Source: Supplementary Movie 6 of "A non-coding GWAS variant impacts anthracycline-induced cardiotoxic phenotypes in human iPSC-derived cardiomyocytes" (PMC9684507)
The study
The authors use cardiomyocytes made from human induced pluripotent stem cells to study rs28714259, a non-coding G/A variant. An earlier genetic study linked its A allele to heart failure after anthracycline chemotherapy. They test whether genotype changes how the cells respond to doxorubicin, with or without dexamethasone, which activates the glucocorticoid receptor.

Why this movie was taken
It is one of six representative movies, three conditions (control, doxorubicin, dexamethasone then doxorubicin) for each of G/G and A/A. This one shows A/A cells given 100 nM dexamethasone for 24 h, then 1 µM doxorubicin for 24 h. It is a single 10x phase contrast view of a cardiomyocyte layer, with no fluorescent marker, taken at 37 °C and 5% CO2. The methods give images every 5 ms for 15 s per field, converted to 12 frames per second; how the frames in this file map to real time is uncertain. No clock or scale bar is visible.

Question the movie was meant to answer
How do A/A cardiomyocytes contract, in strength and rate, after dexamethasone pre-treatment and doxorubicin?

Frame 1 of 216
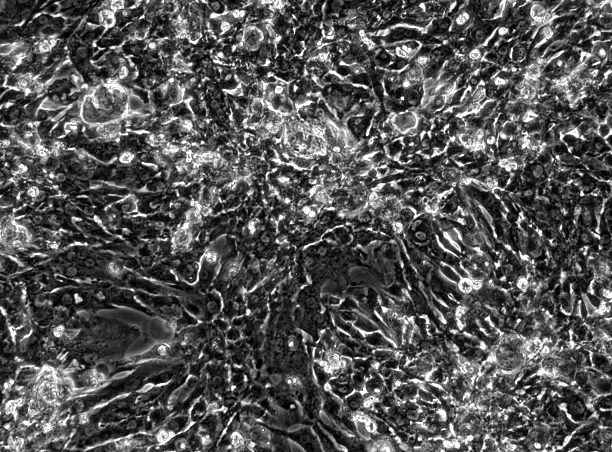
This is a sheet of human iPSC-derived cardiomyocytes that normally works as one electrically coupled muscle. Spontaneous action potentials spread through gap junctions, and each opens L-type calcium channels and triggers calcium release from the sarcoplasmic reticulum. Myofilaments then shorten until calcium is pumped away, and because the cells adhere to one another and to the dish, each beat tugs on neighbours. Doxorubicin can weaken this chain: in other work it poisons topoisomerase IIβ, damages DNA and impairs mitochondria and calcium handling. Dexamethasone, given first, activates the glucocorticoid receptor and so changes transcription; the experiment asks how A/A cells beat after both drugs.

After the full treatment, the layer is still largely attached and near-confluent. Elongated cells line up in strands that fan out around a compact region in the lower part of the sheet, probably lines along which tension is carried, while thicker mounds sit between them. A few broad, flat, thin areas may be very spread cardiomyocytes or non-myocytes. Scattered rounded, phase-bright cells could be dying or loosely attached, but without an untreated comparison or viability marker they cannot be blamed on doxorubicin. One still image cannot show whether the sheet is contracted or relaxed; beating must be judged from displacement.

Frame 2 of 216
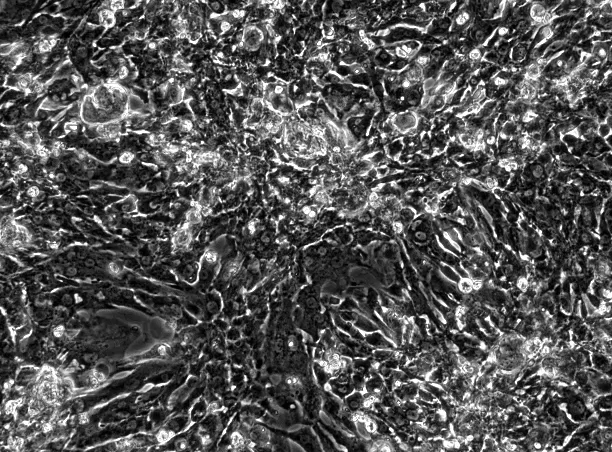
The cardiomyocytes do not visibly shorten over this single frame interval. Strands, mounds and cell borders hold their positions relative to one another, even in the upper-left part of the sheet where the images differ most, and no strand draws its neighbours toward it.

The simplest reading is that the sheet is between beats, with cytosolic calcium low, few cross-bridges cycling and the cells held at resting length by their adhesions. Stillness this brief cannot separate that pause from other states. The frames could fall at the peak of a contraction, where shortening briefly levels off, or the sheet could be beating too weakly to resolve or have stopped under doxorubicin. The interval therefore serves as a provisional positional reference for later displacement and says nothing yet about the rate or strength of beating in these A/A cells.

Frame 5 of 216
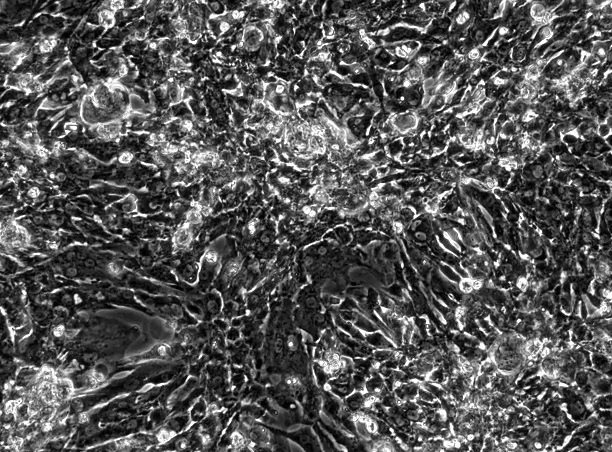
The cardiomyocytes have now started a beat. They stay still through frame 3, and then within one frame interval cells in many parts of the sheet begin to move together. That fits an action potential spreading through gap junctions and calcium engaging the myofilaments. In other iPSC-cardiomyocyte monolayers the wave travels at about 9–11 cm/s (PMC7844414), so a field this small should be activated well inside one frame interval.

Between the two largest upper mounds, the inner edge of the large round mound and the granular clump move toward each other, by much less than a cell length, so the muscle between them is probably shortening. The granular mound has begun to shift as well, and so has a thick mound in the lower sheet, whereas the broad flat cell and the fanned strands barely move. Because the motion starts from stillness and draws neighbours together, shortening explains it better than recoil from an earlier beat. Some A/A cells therefore remain mechanically active after both drugs; rate and strength need full cycles.

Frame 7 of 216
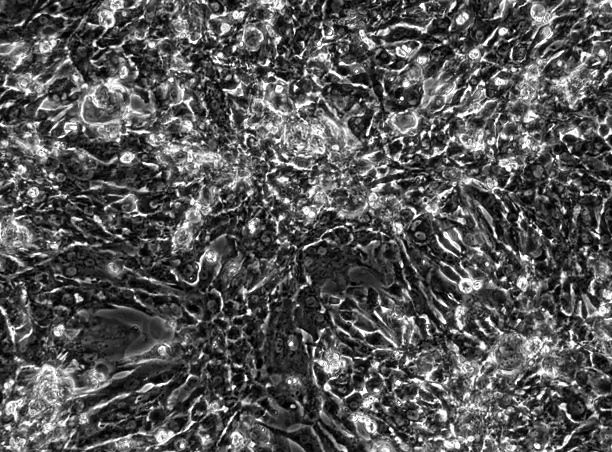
The cardiomyocytes between the two largest upper mounds are still contracting, but the pull has changed sides. The rounded cell and granular clump, first drawn toward the large round mound, reverse, pass their resting position and move toward the granular mound, which also moves toward them. The muscle beside the granular mound is therefore shortening while the muscle beside the round mound is pulled out again. Most of this shift comes in the first frame interval and then slows, as expected when shortening meets stretched neighbours and adhesions.

Two groups with different twitch time courses are probably pulling against each other. The second tightens about two frames after the first, roughly 0.17 s at 12 frames per second, which seems too long for ordinary conduction over so short a distance; slower or longer-lasting tension is likelier, though locally poor coupling could also delay it. A mound in the lower sheet reverses too, while the flat cells and fanned strands hardly move, perhaps because they are stiffer, weaker or non-contractile. Displacement alone cannot tell which, nor assign the patchiness to doxorubicin.

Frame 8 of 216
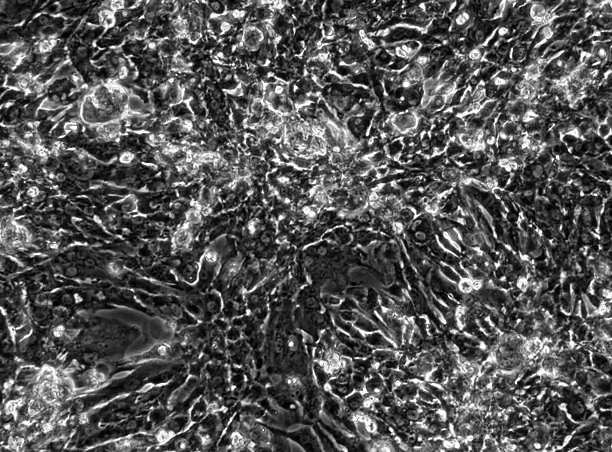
The cardiomyocytes relax within this frame interval. The rounded cell and granular clump slip back toward the large round mound, the granular mound eases the other way, and the crowded layer between them opens. Nearly every part of the sheet returns close to the position it held in frames 1–3, so relaxation is close to complete and leaves little lasting shortening. A steady drift or one-way focus change would not produce this return.

Underneath, SERCA and the sodium-calcium exchanger are probably clearing cytosolic calcium, so cross-bridges detach and stretched neighbours, adhesions and titin pull the cells back toward resting length. The first beat thus occupied about four frames, near a third of a second at 12 frames per second. At least some A/A cells can both contract and relax after both drugs, but beat rate needs the next contraction.

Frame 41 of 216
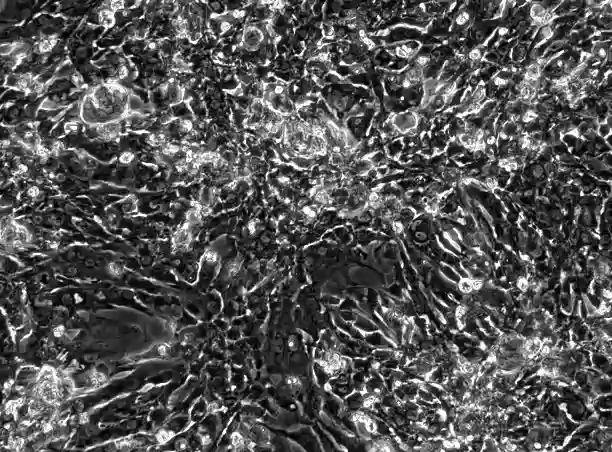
The A/A cardiomyocytes keep beating with the same two-step pattern. Four more beats have passed, beginning at frames 13, 21, 29 and 37. In each, the cells between the two large upper mounds are drawn first toward the round mound and then toward the granular mound, and they return to nearly the same positions; at frame 41 they are again at rest. This repetition fits a recurring action potential and calcium transient, with relaxation largely complete before the next beat; calcium itself is not visible.

A cycle takes about eight frames: 0.68 s at 12 frames per second, or 0.57 s if the file spans 15 s, giving about 90–105 beats per minute. That rate is provisional because the time mapping is uncertain.

Mounds in the lower sheet twitch in the same frames, more weakly, while the fanned strands and broad flat cells hardly move. No detachment or lasting contracture appears, and the altered texture of the flat cells looks like compression rather than thinning. Rhythmic contraction therefore persists after both drugs, but displacement is not force, and only the matched conditions could show whether dexamethasone helped.

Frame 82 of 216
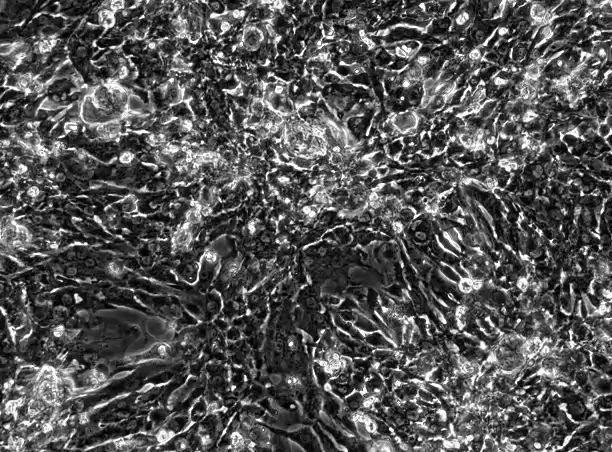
The A/A cardiomyocytes keep beating steadily over this interval without visibly tiring. Five more beats begin at frames 45, 53, 61, 69 and 78, and by frame 82 the last has relaxed. In each, the cells between the two large upper mounds and the granular clump go first toward the round mound and then past rest toward the granular mound, by much the same distance as before. The provisional rate stands and no beat is missed. This regularity probably reflects stable pacemaking, with enough ATP and calcium reuptake for the cells to relax between beats, though neither is measured here.

Borders, mounds and fanned strands keep their arrangement, so no lasting shortening or detachment has built up. A faint round outline at the narrow end of the broad flat cell has moved by part of its own width while the cell's edge stayed put; it may be a loose rounded body lying over the cell, or a vacuole, although compression blurs it. Seconds of stability cannot exclude slower doxorubicin injury or show that dexamethasone protected these cells.

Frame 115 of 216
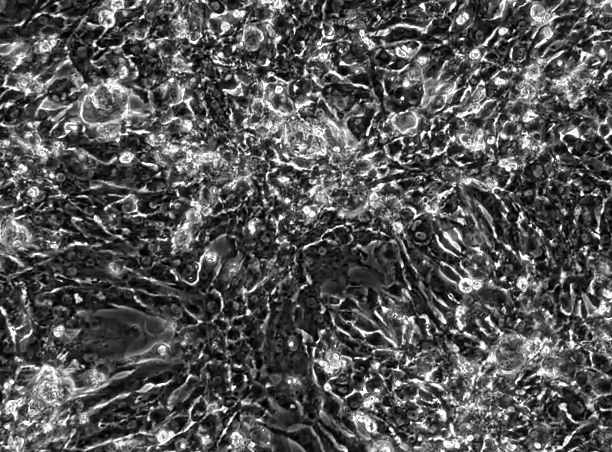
The A/A cardiomyocytes keep the same beat, with no sign of a progressive change. Beats begin at frames 86, 94, 102 and 111, and at frame 115 the cells have relaxed again. Between the upper mounds they move for about half of each approximately eight-frame cycle, first toward the round mound and then toward the granular mound, and stay nearly still for the rest. The quiet phase suggests that calcium is low and few cross-bridges are attached before the next action potential, although neither is visible.

Borders, mounds and fanned strands return to their earlier positions, which argues against diastolic shortening building up or adhesions failing over these beats. Mounds in the lower sheet still twitch weakly in step, and the strands and flat cells hardly move. In other work, doxorubicin slowed calcium decay in iPSC-cardiomyocytes from sensitive patients (PMC8904375); here, so few frames cover each twitch that modest slowing would be missed. The movie shows sustained rhythm, but not normal contractile strength or dexamethasone protection.

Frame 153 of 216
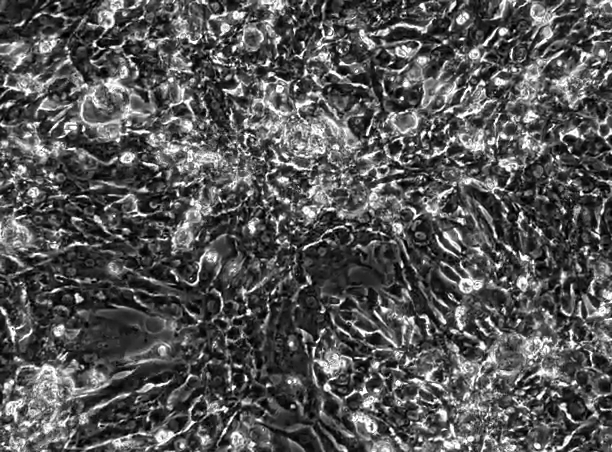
The A/A cardiomyocytes have not visibly changed state: beats begin at frames 118, 127, 135, 143 and 151, and frame 153 catches the second half of the last one. The rounded cell and granular clump, just drawn toward the round mound, now lie beyond rest toward the granular mound as the muscle on that side tightens. Movement remains strongest around these mounds and weaker in the lower sheet. Borders, mounds and strands keep their arrangement, with no new detachment or lasting shortening.

Because the same cells move in the same order over many beats, the pattern probably reflects fixed differences in myofibril content, twitch time course, adhesion or stiffness rather than activation wandering through the sheet. Successive beats move the sheet by almost the same amount, so large alternation between strong and weak beats is not present. In other work, iPSC-derived cardiomyocytes self-pace partly because their inward-rectifier potassium current is small (PMC7789971), which could sustain this rhythm. Persistent rhythm still does not establish preserved force or a dexamethasone effect.

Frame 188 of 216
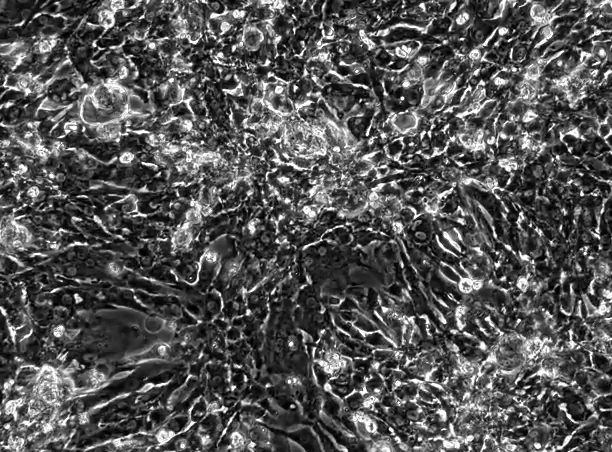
The A/A cardiomyocytes remain in the same state late in the recording. Beats begin at frames 159, 167, 175 and 183. In the last, the rounded cell and granular clump move toward the round mound, swing past rest toward the granular mound by frame 186, and are back near rest at frame 188. No second twitch is visible in the quiet phases, which argues against frequent, large aftercontractions. In other work, doxorubicin increased diastolic calcium leak and delayed afterdepolarizations in iPSC-cardiomyocytes from sensitive patients (PMC8904375); small calcium releases that cause no movement would be missed here.

Borders, mounds and strands keep their places, and the lower sheet still moves more weakly than the upper mounds, so neither lasting shortening nor detachment has appeared. Pacemaking and relaxation are probably keeping up with demand in these cells, but their small displacement does not measure force or show dexamethasone protection.

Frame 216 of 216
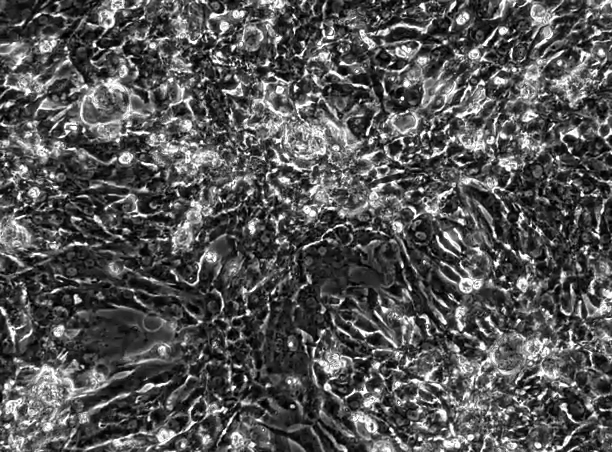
The A/A cardiomyocytes end the recording at the start of another beat. After beats beginning at frames 191, 200 and 208 they rest through frame 215. In frame 216 the rounded cell and granular clump shift toward the large round mound while that mound's inner edge moves to meet them. This is the first step of every beat, so calcium is probably rising again and cross-bridges are engaging.

Twenty-six full beats have passed at about 8.15 frames each, with no missed beat, slowing, loss of amplitude or growing contracture. The whole sheet takes part at the same frames, unevenly: most around the upper mounds, less in the lower mounds, hardly at all in the fanned strands and broad flat cells. The movie therefore supports regular, spatially uneven contraction of A/A cells after both drugs, at a provisional 88 beats per minute (12 frames per second) or 106 (15 s for the file). It cannot separate local weakness from stiffness or cell composition. Whether glucocorticoid receptor activation preserved any of this function requires the doxorubicin-only and untreated A/A cells, with G/G counterparts testing genotype.

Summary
A/A cardiomyocytes pace themselves and beat as a coupled but mechanically uneven muscle sheet. In such cells, action potentials admit calcium, release more from the sarcoplasmic reticulum and drive cross-bridge shortening; SERCA and sodium-calcium exchange then allow relaxation. Electrical activity and calcium are not visible here.

The first beat spans frames 4–7, with relaxation by frame 8. Twenty-six full beats follow one another every 8.15 frames on average: 0.68 s at 12 frames per second, or 0.57 s if the file spans 15 s. A twenty-seventh begins in the last frame. Each displacement lasts about 3.6 frames. Every beat has two steps: cells between the upper mounds are drawn toward the large round mound, then past rest toward the granular mound. All parts of the view start within the same frame or nearly so, but the upper mounds move most, the lower mounds less, and the fanned strands and broad flat cells hardly at all. Rhythm, amplitude and resting position stay stable, with no visible detachment.

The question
The movie answers it partly. For rate, these A/A cells beat regularly after dexamethasone and doxorubicin, at about 88 beats per minute (12 frames per second) or 106 (15 s for 216 frames), without a missed beat or slowing; timing variation below one frame would be missed. For strength, displacement is small and repeatable (peak values vary by under 5%), but it depends on stiffness and adhesion as well as force.

The matched A/A movies give one field each, assuming the same frame conversion. Control cells beat every 12.9 frames, each displacement lasting 6.8 frames; doxorubicin-only cells beat every 7.2 frames, lasting 3.5, with less even intervals (standard deviation 0.75 frames, against 0.44 here and 0.40 in control). So this field beats faster and more briefly than control, and only slightly slower and more regularly than doxorubicin alone. Doxorubicin also raised beating rate in engineered human heart muscle (PMC8904375). Single fields cannot establish a drug, dexamethasone or genotype effect; replicates and force measurements are needed.

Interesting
1. In all 26 beats, the muscle beside the round mound shortens about two frames before the muscle beside the granular mound, and the cells between are pulled one way and then the other. Two groups with different twitch time courses probably compete; in other monolayers conduction at 9–11 cm/s (PMC7844414) would make a firing delay far shorter. I am confident of the order, not the cause. High-speed displacement maps with voltage or calcium imaging would separate slow tension from late firing.

2. The fanned strands and broad flat cells hardly move while mounds on either side twitch in step. They could be non-myocytes, stiff cells or weak muscle. I am confident of the stillness. Troponin T staining with calcium imaging would distinguish these.

3. A round outline at the narrow end of a broad flat lower cell shifts slowly over the movie by roughly half its width or more and sharpens, while the cell's edge stays put. So fast a drift suggests a loose rounded body above the cell more than a drug-related vacuole. Confidence is low, since compression alters its texture. Focus stacks with membrane and lysosome markers would help.

